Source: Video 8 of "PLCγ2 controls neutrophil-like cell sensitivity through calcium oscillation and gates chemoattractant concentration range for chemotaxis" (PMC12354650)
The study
The authors compare control (CTL) human neutrophil-like HL60 cells with HL60 cells stably knocked down for the phospholipase PLCγ2 (plcg2kd), and test calcium, Ras, PI3K and actin signalling and chemotaxis after adding chemoattractant at different concentrations.

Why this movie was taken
It follows PI3K activity in live cells given uniform fMLP (10 nM), added at the start of the movie (time 0). Green is PH-GFP, a biosensor that binds PIP3, the lipid made by PI3K; red is a plasma membrane marker. Top row CTL, bottom row plcg2kd. The columns appear to be green, red, transmitted light and merge. Confocal microscopy, cells on fibronectin-coated glass. The printed clock runs from 0 to 1.667 min over 41 frames, about 2.5 s apart. Printed scale bar 10 µm. The movie was identified from the file number and colours; the frames carry no probe, genotype or dose label, and the supplement's numbering is inconsistent.

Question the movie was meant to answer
Where is the PIP3 sensor in each cell type, and does its distribution change over time after fMLP?

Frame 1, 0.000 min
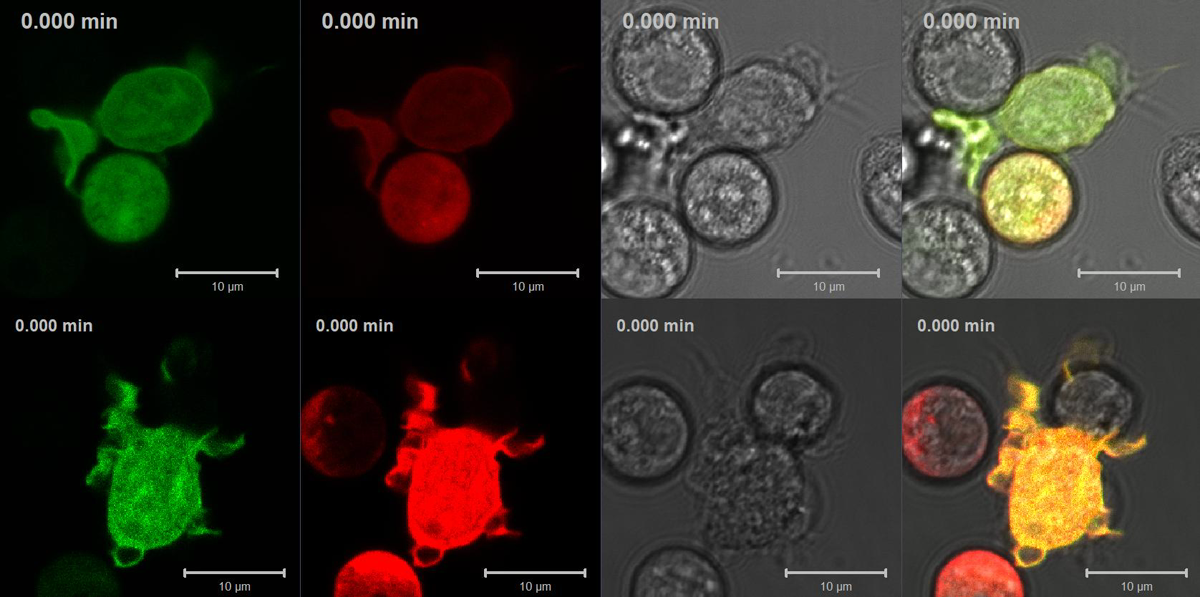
These neutrophil-like HL60 cells read fMLP through a G-protein-coupled receptor. In neutrophils generally, its Gβγ and Ras activate PI3K, which converts PIP2 in the plasma membrane to PIP3. PIP3 helps drive actin-based protrusion, and PTEN and SHIP remove it. PLCγ2 cleaves PIP2 into IP3, which releases calcium, and diacylglycerol. Both can feed back on Ras: in HL60 cells the calcium-dependent Ras inhibitor CAPRI shuts Ras off, and losing it raises basal Ras and makes protrusion very active (PMC9630474). So losing PLCγ2 could either weaken or prolong PI3K signalling. PH-GFP moves from cytosol to membrane as PIP3 rises. Uniform 10 nM fMLP gives no direction, so the test is whether each cell type recruits the sensor, where, and for how long.

At time zero the oval control cell holds its sensor in the body with a modest rim, and a bright process lies beside it. The round control cell is diffuse, but the membrane marker also floods its interior without outlining its edge, so it may be unhealthy and a poor test of signalling. The knockdown cell already extends ruffles, projections and ring-shaped folds from several sides, so its actin is active. Its sensor is no more edge-enriched than the membrane marker, so extra basal PIP3 is not shown. With one well-labelled knockdown cell and no earlier frame, I cannot yet separate a resting difference from a very early response.

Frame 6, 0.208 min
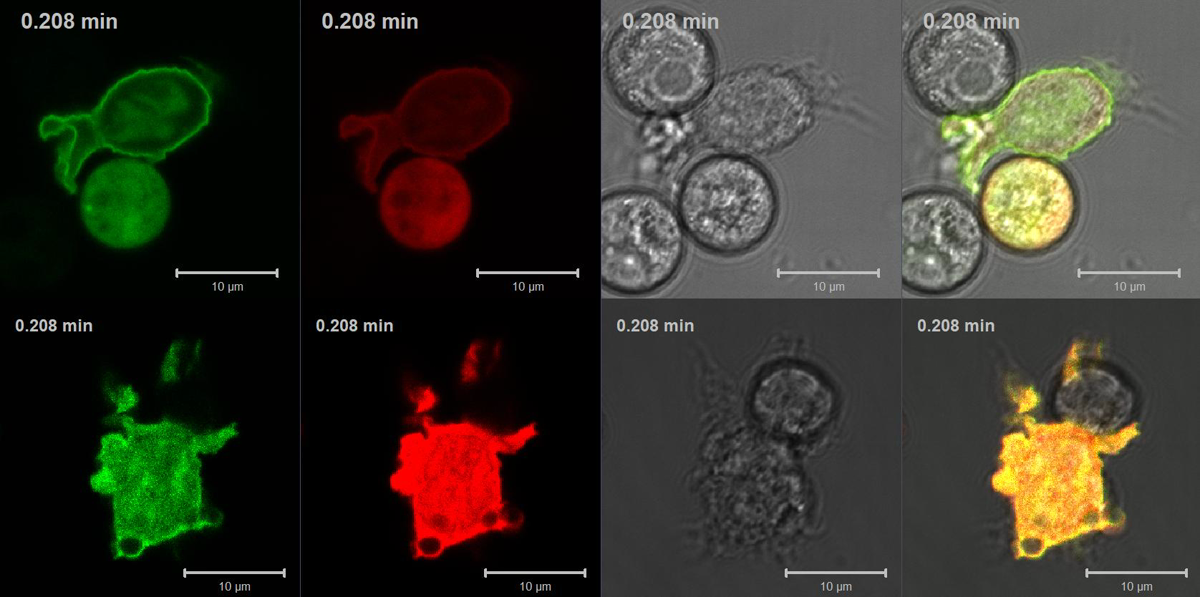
The fMLP-responsive control cell has switched on PI3K around its whole edge. PH-GFP leaves the cytosol of the oval cell and gathers in a sharp, nearly continuous rim, also outlining the adjoining process, which now looks like part of the same cell. The rim strengthens from about 0.125 min and is clear by 0.167 min, while the body has lost about a quarter of its sensor. The membrane marker changes less, so new PIP3 explains this better than membrane folding or refocusing alone. An all-round rim fits uniform ligand. The round control cell stays diffuse in both sensor and membrane marker. Because the marker does not outline its membrane, damage or leakiness is as likely as a missing receptor pathway, and its silence says little about PI3K.

Jolted or swept-away cells suggest fMLP arrived near 0.042 min in the control and 0.083 min in the knockdown; the knockdown's ruffles therefore probably preceded stimulation. Since then its side ruffles have broadened and merged, consistent with actin-driven spreading, but its sensor still fills body and protrusions alongside the membrane marker, without clear cytosolic depletion.

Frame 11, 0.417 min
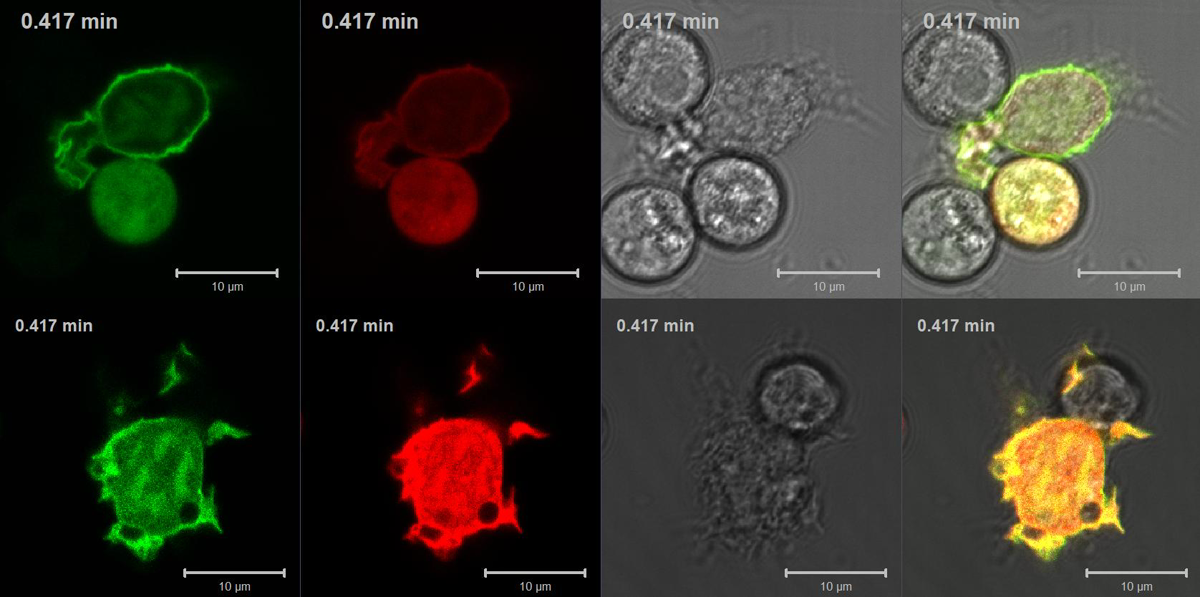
The knockdown cell now also recruits the PIP3 sensor, gradually rather than as a sharp rim. By eye, PH-GFP sharpens from about 0.333 min along its upper and right edges and in the side and lower ruffles, while the body, probably mostly nucleus, turns patchy and loses about 14% of its sensor. The edge-to-body ratio of the sensor has climbed about 40% since the apparent fMLP arrival while that of the membrane marker stays flat. This favours new PIP3 over membrane folding, though part of the body is saturated in the marker. Its rim is less even than the control's and appears later after the apparent stimulus, but one cell cannot establish a delay due to PLCγ2 loss. The cell's upper side rounds out while its lower ruffles extend, consistent with actin-driven protrusion. A round, unlabelled space enlarges at its lower right, possibly a vacuole or a ruffle-enclosed cup.

The responsive control cell sustains its all-round rim and its cytosol darkens further, so PI3K is still outpacing PIP3 removal. Its process shortens and crumples toward the body, probably by retraction. The round control cell still does not respond.

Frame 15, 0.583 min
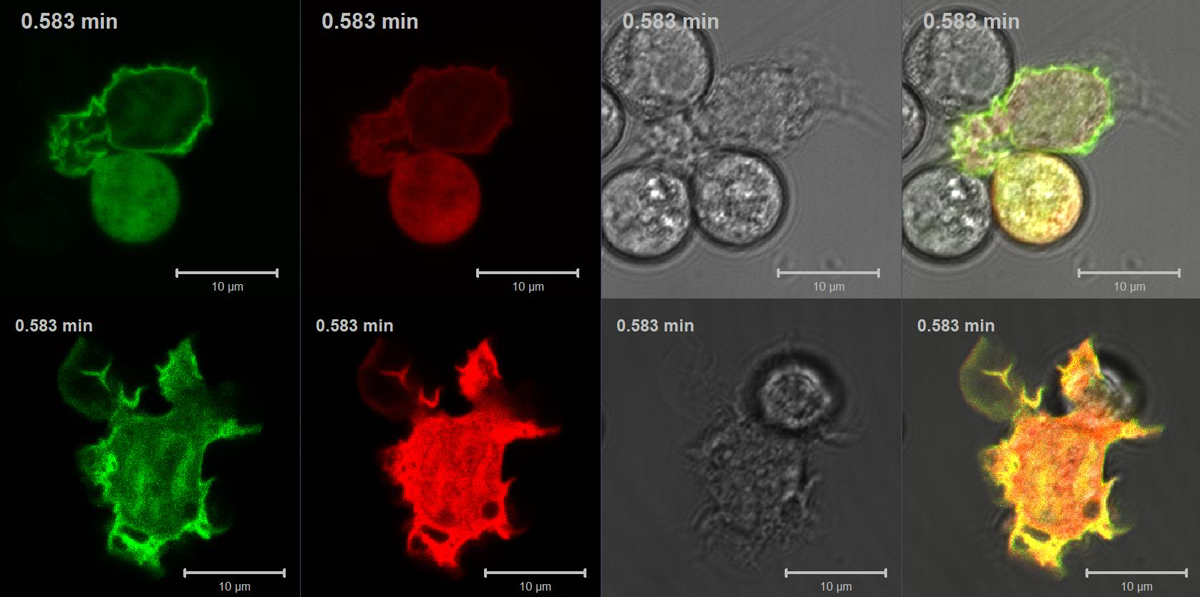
The control cell is turning its all-round PIP3 signal into shape change. Its sensor rim persists around a dark cytosol, but the once-smooth edge becomes scalloped with short points, and the process, after drawing in, widens into a lobed, flatter ruffle lined with PH-GFP. This fits PIP3 promoting Rac-driven actin assembly, as known in neutrophils, with no single front yet chosen. The round control cell stays diffuse.

The knockdown cell keeps PIP3 sensor along its margins while its body stays richer in membrane marker. Its upper patch and side spike, separate at first, now join the body, and a thin rounded veil with a sensor-rich fold appears at its upper left. Actin-driven spreading probably contributes, but the neighbour's changed dark outline suggests a focus shift that could reveal existing membrane. Both markers rise together in these areas, so growing area alone does not show stronger PI3K activity. The body, however, keeps losing sensor and the edge-to-body ratio of PH-GFP still climbs while the marker's does not, so PIP3 is probably still rising.

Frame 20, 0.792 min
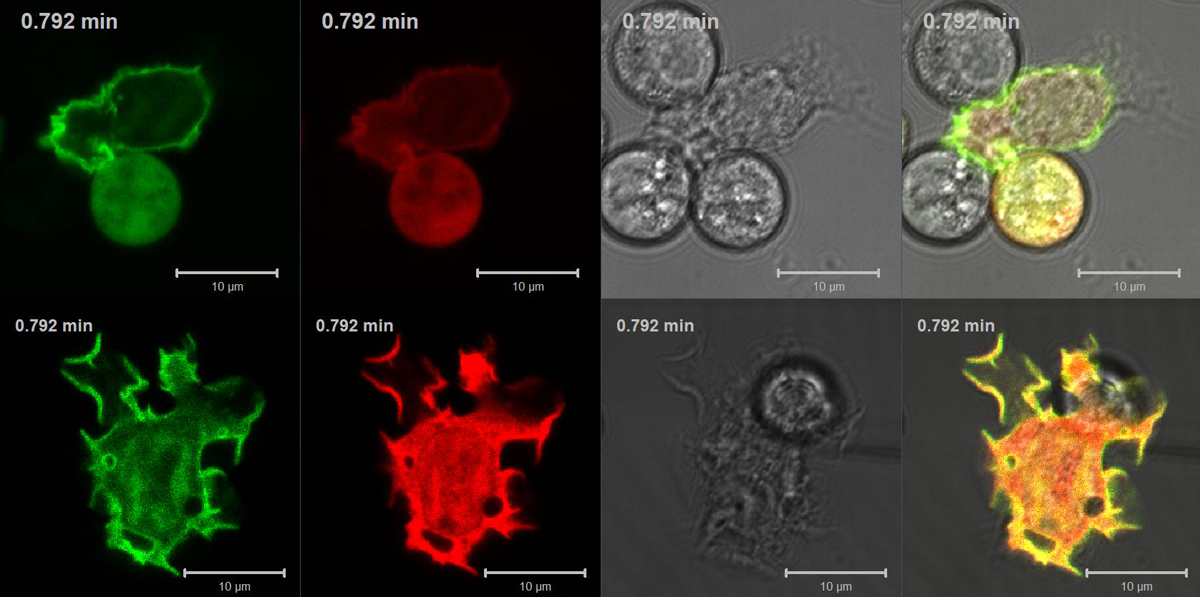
The control cell may be starting to break symmetry despite the uniform fMLP. PH-GFP stays on its rim around a dark cytosol, but the signal now looks strongest on the process, whose lobes merge into a compact, pointed protrusion, while the body's edge smooths, loses many of its short points and carries less sensor than before. In polarizing neutrophils, PIP3, Rac and actin reinforce one another at a front. The process is probably becoming that front, though folded membrane could add to its brightness. The round control cell remains diffuse.

The knockdown cell keeps several protrusions active at once. Its upper-left veil fades as its folds lengthen into curved bands; matching ridges in transmitted light support real ruffling over a simple focus shift. The side spike grows into a hooked ruffle, while the broad left ruffle thins and leaves a small sensor-lined ring, possibly a macropinocytic cup. PH-GFP is still moving from body to edges, which are now about as bright as the body while the membrane marker keeps its earlier proportions. PIP3 therefore probably keeps building at many edges, without one dominant front.

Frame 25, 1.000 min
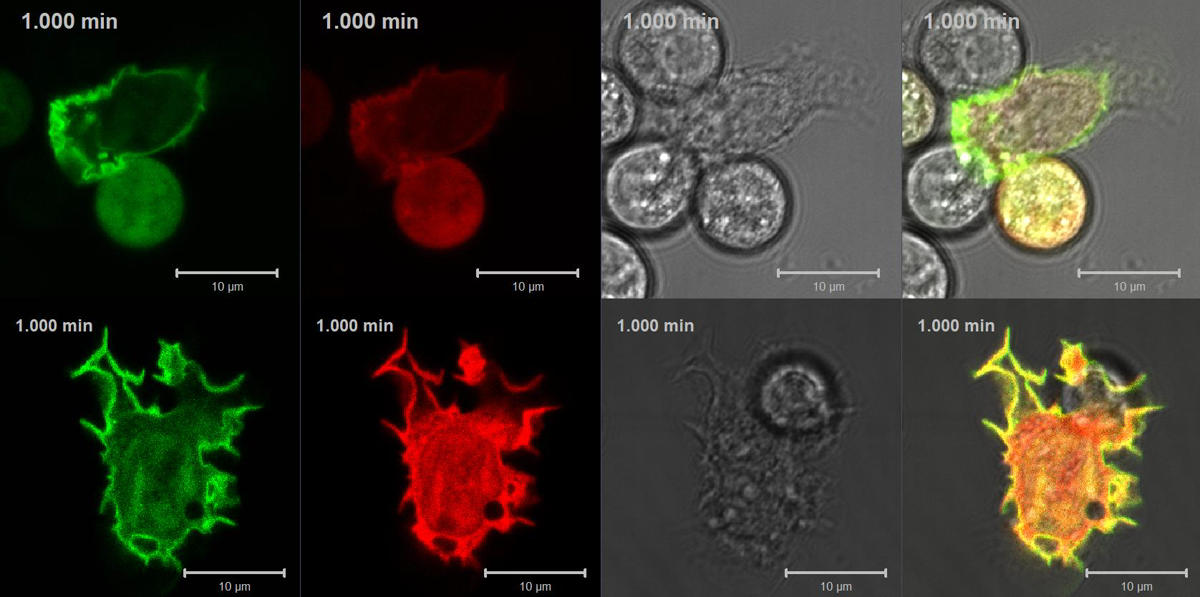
The control cell is building a broad leading edge under uniform fMLP. Its pointed process fans out into a blunt, scalloped front, the neck behind it fills in and the body narrows, so the cell becomes a wedge. PH-GFP is strongest along this front and its fold beside the round cell; the membrane marker rises less there, favouring local PIP3 with some contribution from folding. This strengthens the idea of symmetry breaking, probably through PIP3-Rac-actin feedback; mouse neutrophils likewise polarize PIP3 in random directions under uniform fMLP (PMC4739120). A weaker rim remains around the body, so PIP3 is biased rather than confined to the front. The round control cell stays diffuse.

The knockdown cell remains multipolar while its PIP3 signal strengthens. Its edges now outshine the body: the edge-to-body ratio of PH-GFP has roughly doubled since the apparent fMLP arrival while the membrane marker's has barely changed. Its upper-left folds link into a forked network and the upper-right sheet resolves into thin ridges. The hooked side ruffle shortens, and a separate ruffle below it on the same flank closes into a loop. The small left ring shrinks and vanishes by 0.958 min, either closing or leaving focus; uptake is not shown.

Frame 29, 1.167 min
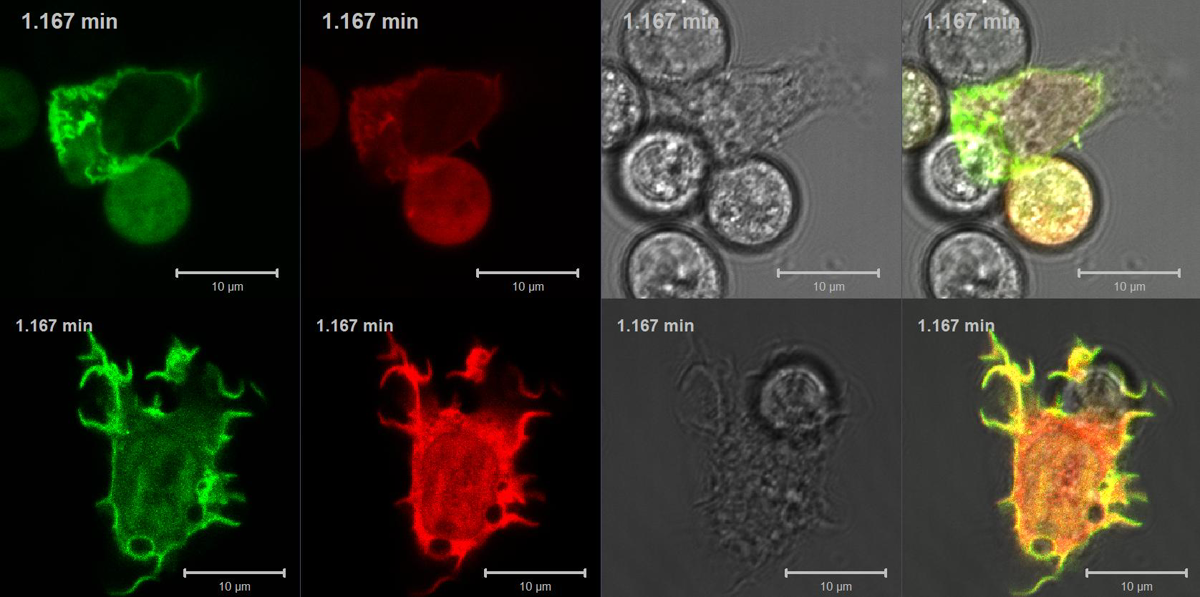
The control cell is turning its front into a flat, folded lamella. PH-GFP, earlier strongest along the scalloped leading edge, now also marks bright folds inside the front, while the body behind becomes a compact, dark oval with only a thin rim. The membrane marker brightens modestly in these folds, so folding contributes, but the front-biased PIP3 persists. The front now overlaps an unlabelled round neighbour, whose outline refocuses. The neighbour slides about 2 µm toward the body after 1.042 min while the front margin stays put, so the neighbour has probably been carried or pushed over the lamella rather than undercut by an advancing edge. The round labelled control cell stays diffuse.

The knockdown cell keeps remodelling without choosing a front. Its upper-left network breaks into curved arms around a rounded veil, its left margin smooths, the side loop compacts and a long thin process appears at the bottom from 1.125 min. The lower opening, present since time zero, rounds into a small sensor-lined ring, a possible macropinocytic cup, though sealing is not shown. The edges stay sensor-enriched, but no longer more so than at 1.000 min, so PIP3 has probably levelled off at several sites.

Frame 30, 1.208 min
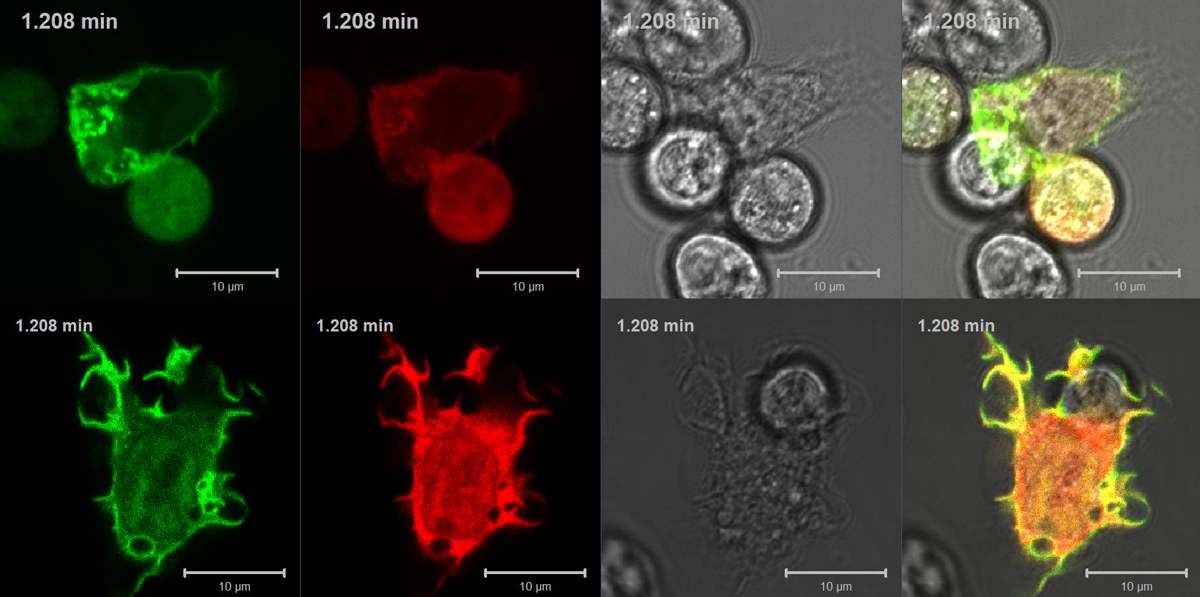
The control cell keeps its PIP3 concentrated in the folded lamella while the body behind stays dark with a thin rim, so the front bias survives another 2.5 s of uniform fMLP. The cell has not crawled. It shifts about 2 µm together with its neighbours and the fine fibres behind it, too fast for neutrophil migration, so the field probably moved. Its overlap with the unlabelled neighbour hardly changes. PH-GFP folds inside the lamella look brighter and more continuous, but a focus change could contribute. The round labelled cell remains diffuse.

The knockdown cell, whose body stays in place, reshapes its ruffles quickly. Its upper-left arms close into a nearly complete loop, and spikes on its lower right bend into a curved, sensor-lined ruffle around an open space. Actin-driven folding probably produces these cup-like shapes, but the frames do not show them sealing. Membrane marker follows the same curves, so the new shapes alone do not show a fresh rise in PIP3; signalling still appears multipolar.

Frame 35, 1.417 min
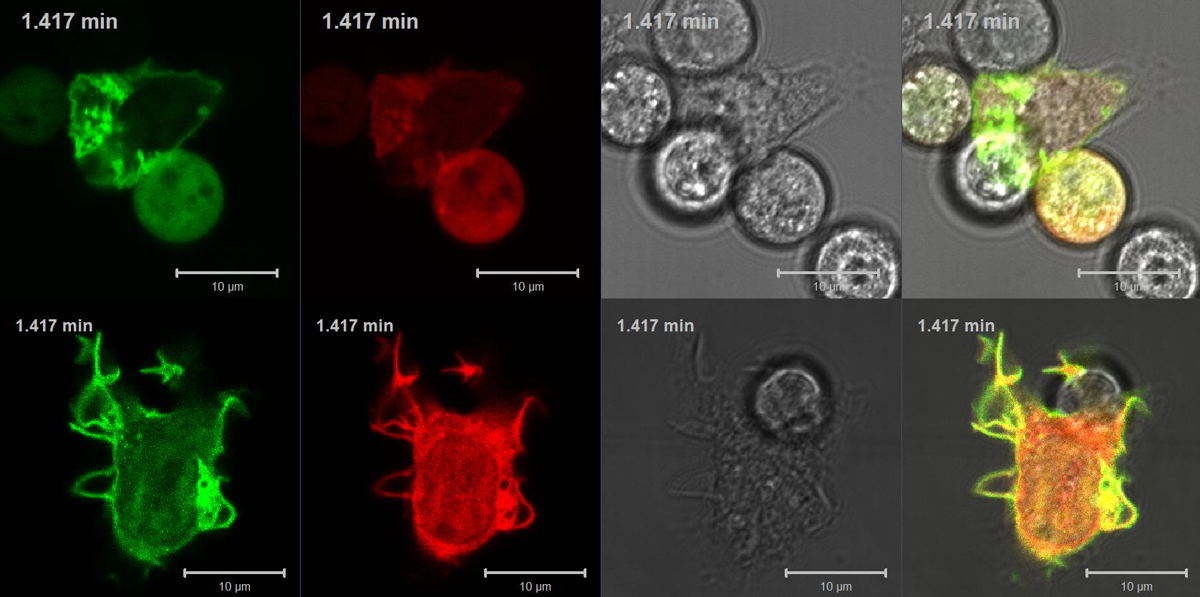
The control cell is narrowing its PIP3 signal toward the front. PH-GFP stays bright in the folded lamella, where the scattered folds become streaks, while the rim around the body thins and the rear tapers to a blunt point. The rear rim loses about 15% of its sensor from 1.208 min while the membrane marker there stays level, so local PIP3 removal or weaker PI3K activity at the rear explains the loss better than a focus shift. A small sensor-bright spot appears at the rear edge from about 1.333 min, perhaps a membrane fold or vesicle. The front hardly advances. The round labelled cell remains diffuse.

The knockdown cell keeps swapping protrusions. A faint veil emerges on its left flank at 1.250 min, becomes a loop by 1.292 min and then narrows, while the bottom process disappears and its margin rounds. The lower ring shrinks and fades by 1.417 min, without showing uptake. Its lower-right ruffles compact into a patch bright in both markers, so folding explains much of that brightness. PIP3 signalling remains multipolar.

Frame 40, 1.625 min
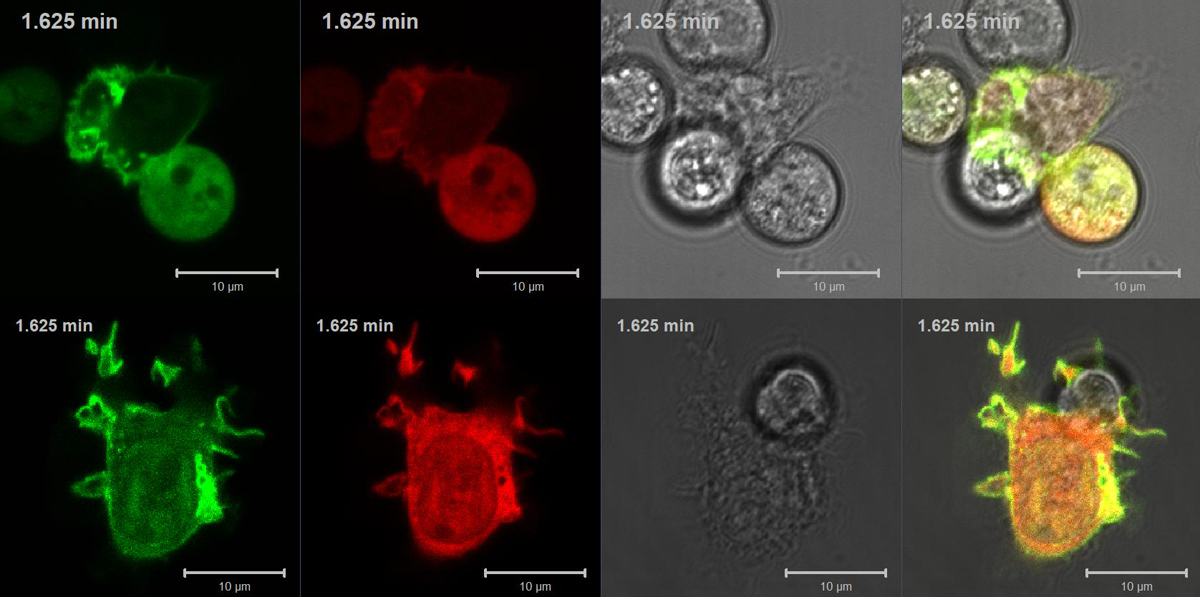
The control cell keeps its PIP3 biased to the front, but the signal there is now weakening as well as redistributing. The brightest parts of the lamella lose about 15% of their PH-GFP after 1.417 min while the membrane marker falls about half as much, which suggests PIP3 removal is starting to win. The streaks inside the lamella fade, leaving a scalloped, sensor-lined margin, a bright fold where lamella meets body and, by 1.625 min, a small ring at the leading edge, a possible macropinocytic cup. Flattening of folds could contribute, and larger dark areas in the round cell suggest the focal plane also shifted. The rear rim and spot fade, and the rear tip shortens. The front still hardly advances, so polarity has formed without clear crawling. The round cell remains diffuse.

The knockdown cell again replaces protrusions rather than choosing one. Its upper-left arms separate from the outer process and curl into a small ring, its left loop shrinks, and its lower-right ruffles compact against the flank. Meanwhile a thin process extends from its upper-right side after 1.5 min. Blurrier transmitted light suggests the isolated pieces may connect outside the plane. PH-GFP stays edge-enriched relative to membrane marker, consistent with sustained, multipolar PIP3.

